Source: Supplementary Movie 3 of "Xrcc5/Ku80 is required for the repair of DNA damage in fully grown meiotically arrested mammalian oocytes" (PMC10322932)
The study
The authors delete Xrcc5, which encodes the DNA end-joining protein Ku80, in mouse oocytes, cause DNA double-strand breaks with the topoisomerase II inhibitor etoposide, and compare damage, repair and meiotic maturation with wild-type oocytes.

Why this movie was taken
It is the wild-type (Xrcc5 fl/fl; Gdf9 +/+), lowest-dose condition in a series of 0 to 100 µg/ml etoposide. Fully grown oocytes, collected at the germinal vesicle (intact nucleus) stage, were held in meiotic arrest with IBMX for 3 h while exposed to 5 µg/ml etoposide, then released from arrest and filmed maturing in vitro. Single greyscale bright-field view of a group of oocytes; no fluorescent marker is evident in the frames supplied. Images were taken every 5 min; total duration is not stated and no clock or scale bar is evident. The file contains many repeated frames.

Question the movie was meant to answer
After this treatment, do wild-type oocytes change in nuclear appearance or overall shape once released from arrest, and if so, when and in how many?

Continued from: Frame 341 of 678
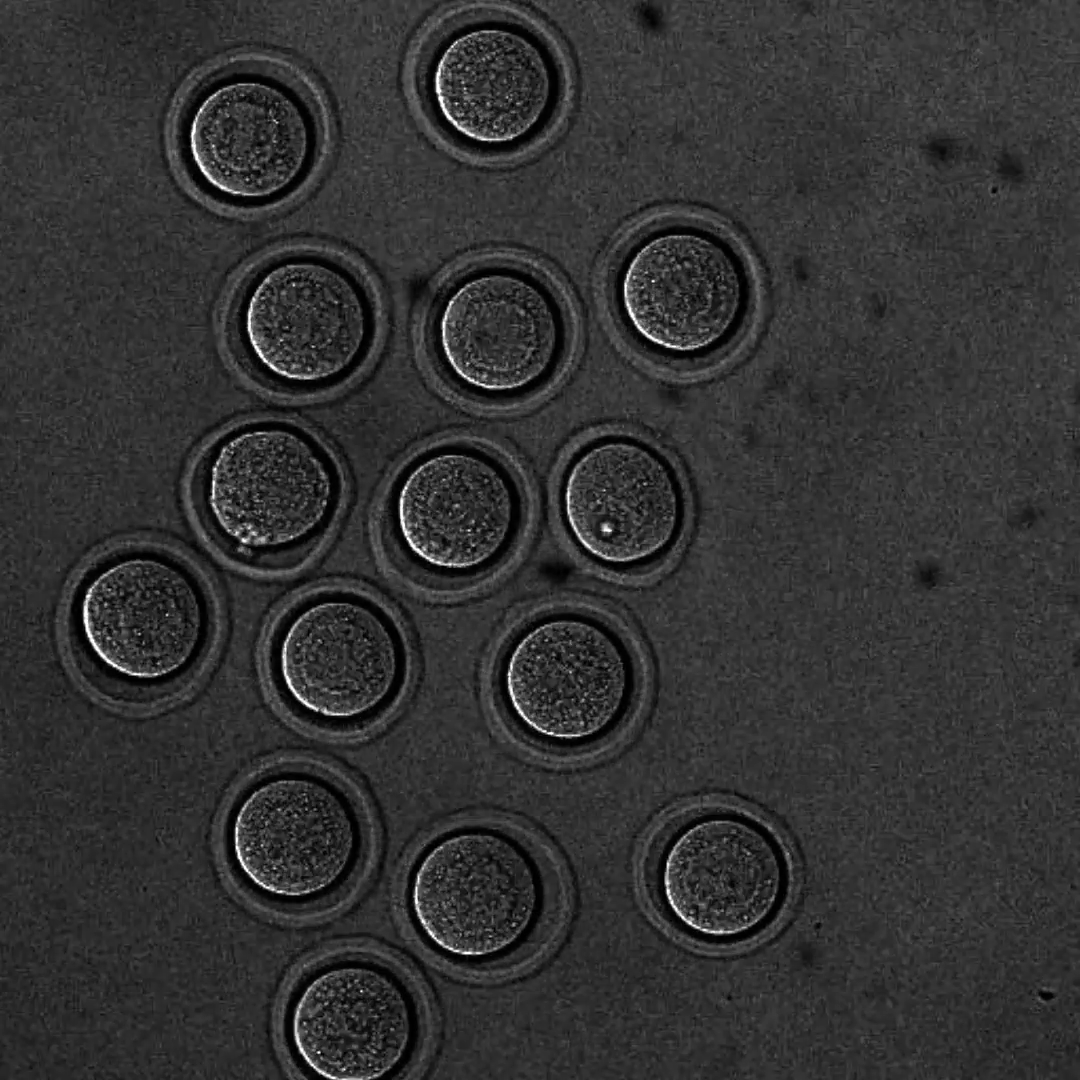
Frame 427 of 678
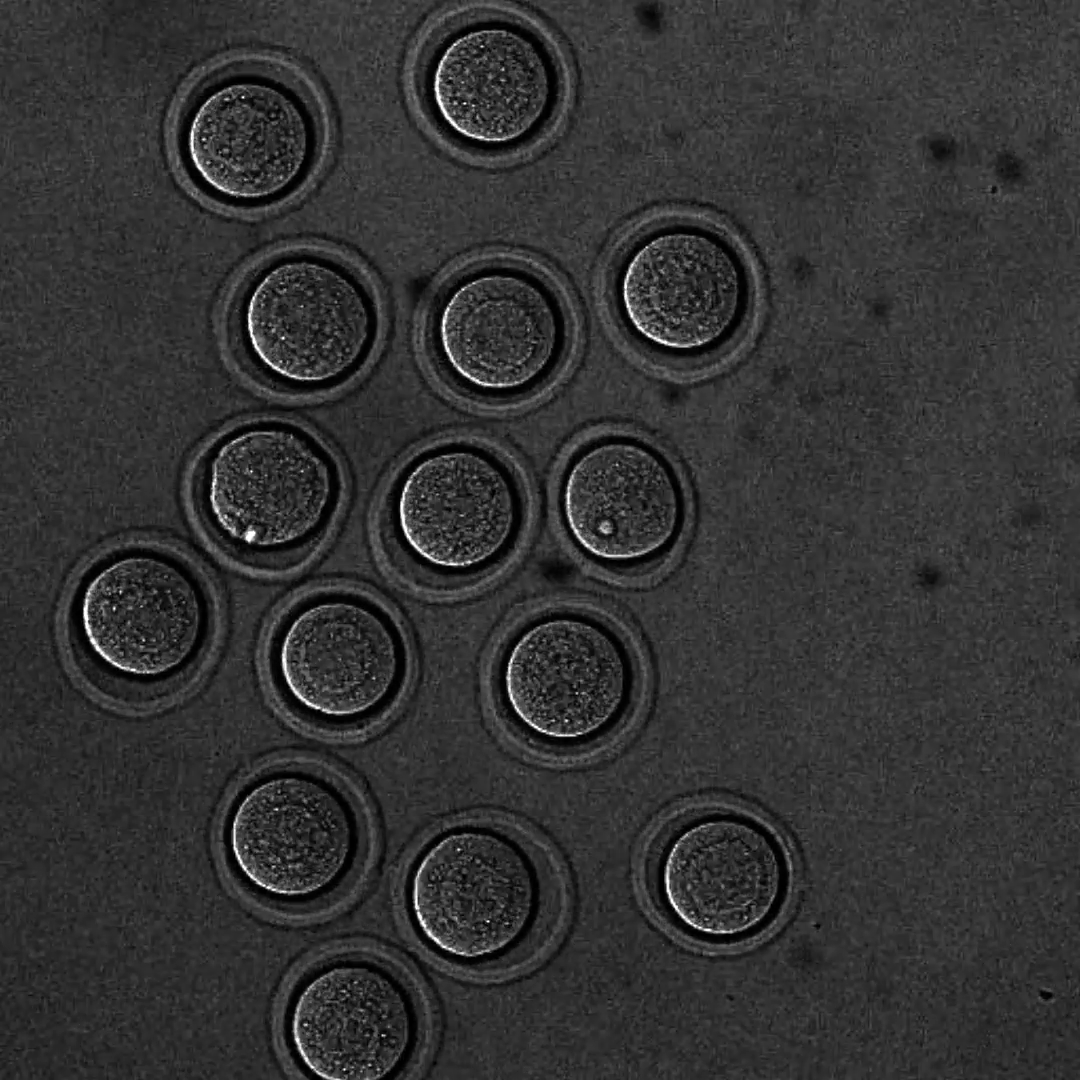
Most oocytes are probably still in meiosis I, since none has extruded a normal polar body. The cell left of the right-hand upper one keeps its ring of granules around a smoother centre throughout. If that zone surrounds the spindle, the spindle has not clearly reached the cortex, which usually precedes polar body extrusion; its position cannot be seen directly.

About 8.3 h have passed since filming began. The paper's untreated wild-type oocytes have not divided by this time either, so these cells cannot yet be called delayed or arrested.

The oocyte below the uppermost left one and the cell above and to the right of the lowest look slightly less round, too little to score as anaphase.

The cortical fragments of the blebbing oocyte gather late into one compact body, still far smaller than a normal polar body. The oval oocyte keeps its nucleolus, so it remains at GV stage, but it changes shape: it rounds up, and the end near the nucleolus withdraws from the zona, opening a clear perivitelline gap. This is shrinkage along one axis, probably cortical or volume change, with no sign of meiotic progress.

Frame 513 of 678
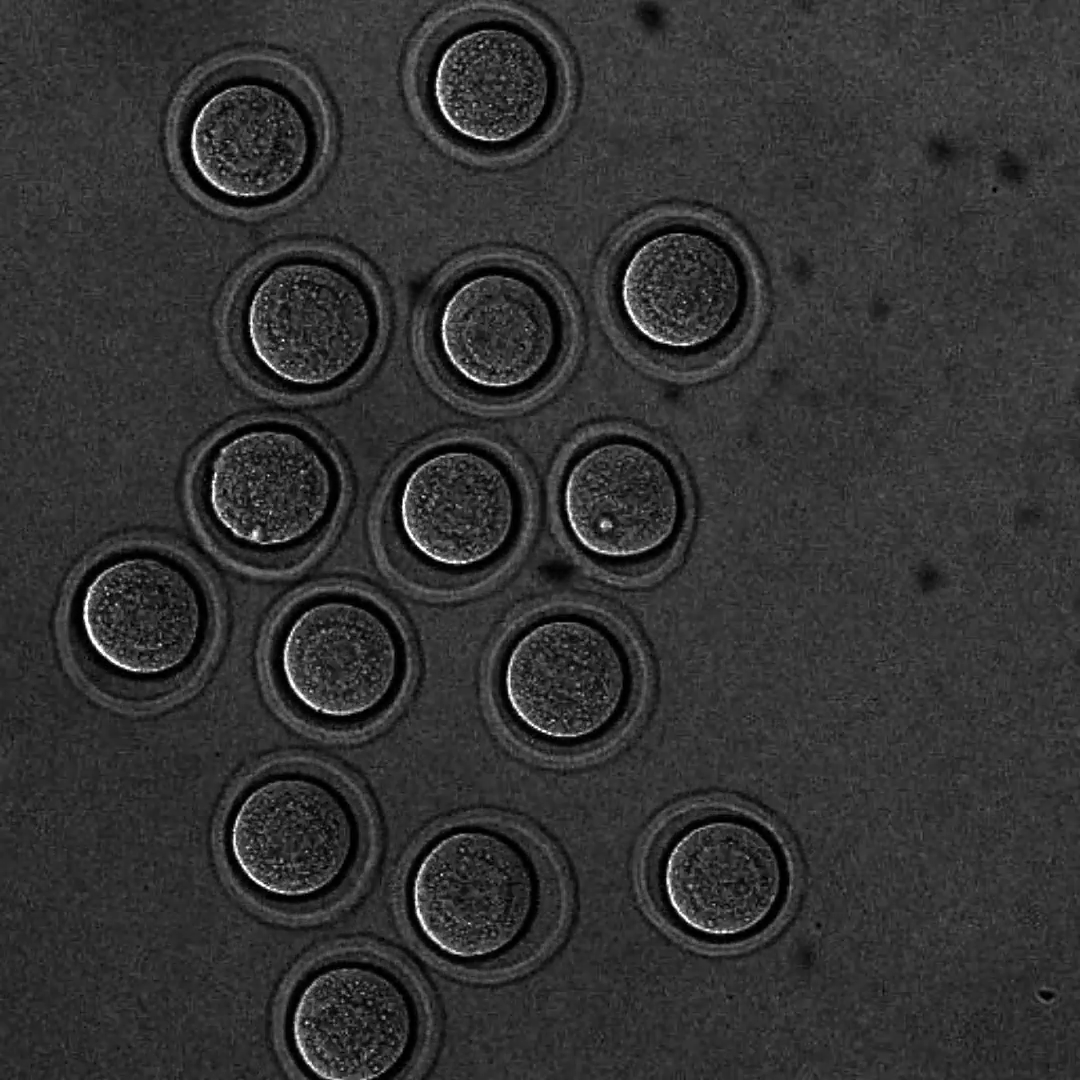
Most oocytes still appear to be in meiosis I before anaphase: none has extruded a normal polar body and none shows the cortical bulge that would precede one. A polar body above or below the focal plane could be missed in one cell, but hardly in the whole group. About 10 h have passed since filming began. In the paper's untreated wild-type movie the first one or two of twelve oocytes are only now starting to divide, so this is about when treated cells should begin to fall behind if they are blocked. In other mouse oocytes, DNA damage, including that from etoposide, can keep the spindle assembly checkpoint active and restrain APC/C (PMC4667640). That may be happening here despite Ku80, but nothing in this view reports checkpoint activity.

The cell left of the right-hand upper one and the cell right of the leftmost keep granules around a smoother centre, consistent with a spindle that has stayed central.

The blebbing oocyte's cortical body dwindles, arguing further against a polar body. The oval oocyte keeps its nucleolus, so it remains at GV stage, and it now sits as a nearly round cell clear of one end of its oval zona.

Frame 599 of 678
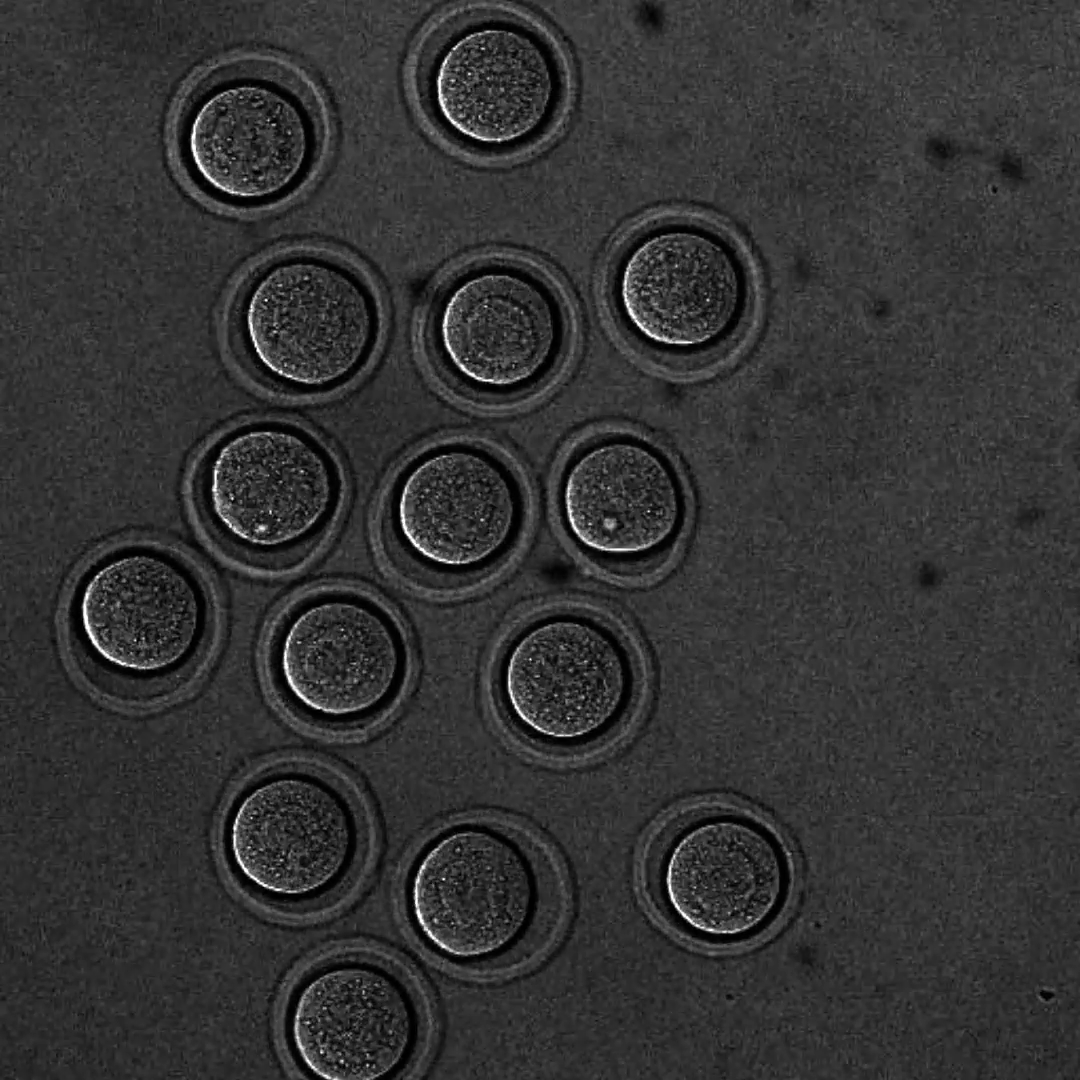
Most oocytes still appear to be held before anaphase I. None has extruded a normal polar body or formed a cortical bulge. About 11.7 h have passed since filming began, and by this time about half or more of the oocytes in the paper's untreated wild-type movie carry polar bodies. A real delay or block after etoposide is therefore now likely, although its cause is not reported here.

The cell left of the right-hand upper one keeps its granules encircling a smoother centre. If that zone surrounds a spindle, the organelle arrangement is being maintained centrally, as expected if spindle migration or the step to anaphase has stalled. Most cells stay round, which argues against widespread cell death, since dying oocytes usually shrink or fragment. The cell above and to the right of the lowest oocyte has become slightly elongated, flattened on one side, without any furrow.

The blebbing oocyte's cortical body brightens and fades without growing or separating; its earlier dwindling did not lead to disappearance. The oval oocyte has shortened further from its zona. Its nucleolus is softer but still in place, probably through focus or nuclear movement, so this cell remains at GV stage while thirteen, probably fourteen, are past it.

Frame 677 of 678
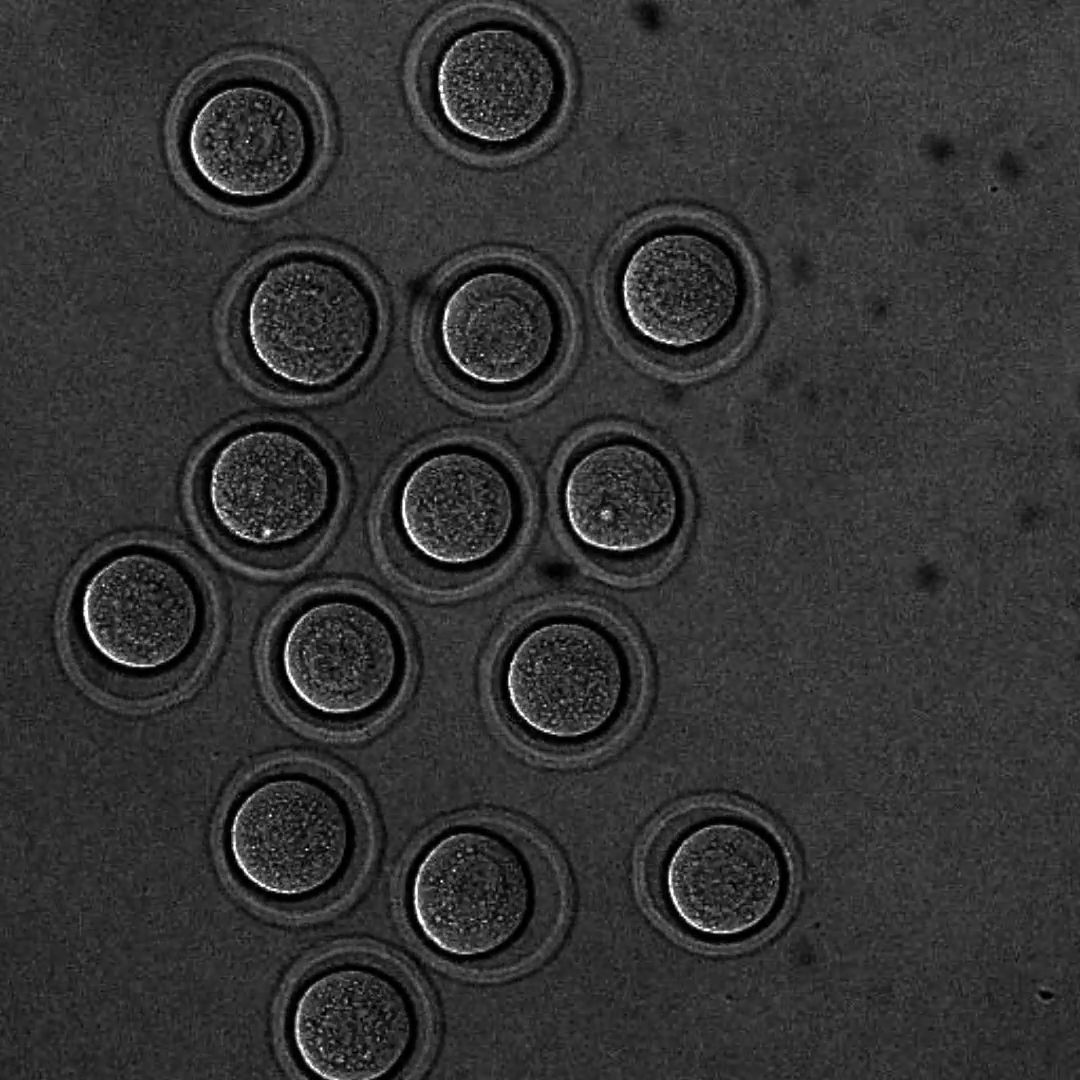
Most oocytes end the movie apparently stalled before anaphase I, with no normal polar body and no cortical bulge. Thirteen, probably fourteen, of the fifteen have lost the nucleolus and none has rebuilt one, so these cells passed GV breakdown but did not visibly divide. About 13.2 h have passed since filming began; by then at least eight of twelve oocytes in the paper's untreated wild-type movie have polar bodies, so the failure here is unlikely to be a matter of time alone.

The cell left of the right-hand upper one and the cell right of the leftmost keep granules around a smoother centre, as expected if organelles stay gathered around a central spindle. The blebbing oocyte's cortical body persists without growing. The oval oocyte keeps a distinct nucleolus, so that cell never left GV stage, but it has shortened into a rounder form away from its zona. The cell above and to the right of the lowest is still slightly elongated; the rest stay broadly round.

Wild-type oocytes thus largely enter M phase after this etoposide dose but do not divide. Damage-sustained checkpoint restraint of APC/C is a plausible cause that this view cannot test, and a separately filmed control cannot exclude differences between cultures.

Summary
Fully grown oocytes wait in prophase I while high cAMP holds CDK1–cyclin B inactive. In other work, IBMX removal lets cAMP fall, CDK1 dismantles nucleus and nucleolus, and a polar body follows hours later. Here all fifteen oocytes kept a nucleolus to frame 23. Probable GV breakdown then spread cell by cell: about five by frame 45, eight by 61, eleven by 97, twelve by 131 and thirteen by 169, with the outlying cell probably a fourteenth. The oval oocyte kept its nucleolus throughout. In several cells a stable nucleolus vanished within 5–10 min, fitting a switch-like CDK1 threshold.

No convincing polar body appeared by frame 677. Granules came to encircle smoother centres, perhaps around unseen spindles. The file holds about 159 distinct images; at 5 min each, frames 45, 97 and 169 fall at about 0.9, 1.9 and 3.3 h, and the end at about 13.2 h, after the first image. The gap between IBMX release and the first image is unknown.

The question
Largely answered. Nuclear appearance changed: thirteen, probably fourteen, of fifteen oocytes lost the nucleolus, mostly between about 45 min and 2 h, the last clear case at nearly 3 h. This dose therefore did not prevent M-phase entry in most cells. In the paper's untreated wild-type movie all twelve nucleoli were gone by about 65–70 min, so entry here was later and less synchronous; but start times may differ, and earlier work found at most about a 10 min shift in breakdown after DNA damage, including etoposide (PMC4659839).

Division differed clearly: none of fifteen extruded a convincing polar body, whereas at least eight of twelve untreated oocytes did, from about 10 h. This supports a delay or block in meiosis I after 5 µg/ml etoposide, from one representative movie each. Other work reports a dose-dependent meiosis I block through the spindle assembly checkpoint (PMC4659839), but also that denuded oocytes can complete maturation after 2 h at 10 µg/ml (PMC13490734), so exposure and culture matter. The cause is not visible here. Most oocytes stayed broadly round; the oval oocyte shortened and the cell above and right of the lowest became slightly elongated. An out-of-focus polar body could be missed in individual cells.

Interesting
1. The oval oocyte, with its off-centre nucleus, alone stayed at GV stage, and rounded up away from its zona, its axis ratio falling from about 1.18 to 1.06. Off-centre nuclei correlate with poor outcome in mouse and human oocytes (PMC7054987); stronger damage signalling could also explain it. Confidence in the retained nucleolus is high, in cause low. Score chromatin configuration and γH2AX, and test whether CHK1 or WEE1 inhibition releases such cells.

2. Granules encircled smoother centres in several matured oocytes, clearest left of the right-hand upper cell in frames 341 and 677. Untreated oocytes form similar rings before dividing, so the ring itself probably marks meiosis I, perhaps organelles layered around a spindle (PMC6959240), and is no sign of damage; its persistence here without division is the notable part. Confidence is moderate in the pattern, low in the meaning. Image tubulin, DNA and mitochondria live; add an MPS1 inhibitor to ask whether the spindle checkpoint prevents anaphase.

3. One oocyte, above and right of the leftmost, shed a small speck at about 2–2.5 h, then formed a cluster of cortical bodies (frame 341) that condensed into one small persistent body. Local blebbing or fragmentation is likelier than a polar body, with moderate confidence: it began hours too early and stayed far smaller than untreated polar bodies. DNA and membrane dyes would distinguish these; myosin inhibition would test whether contraction drives it.

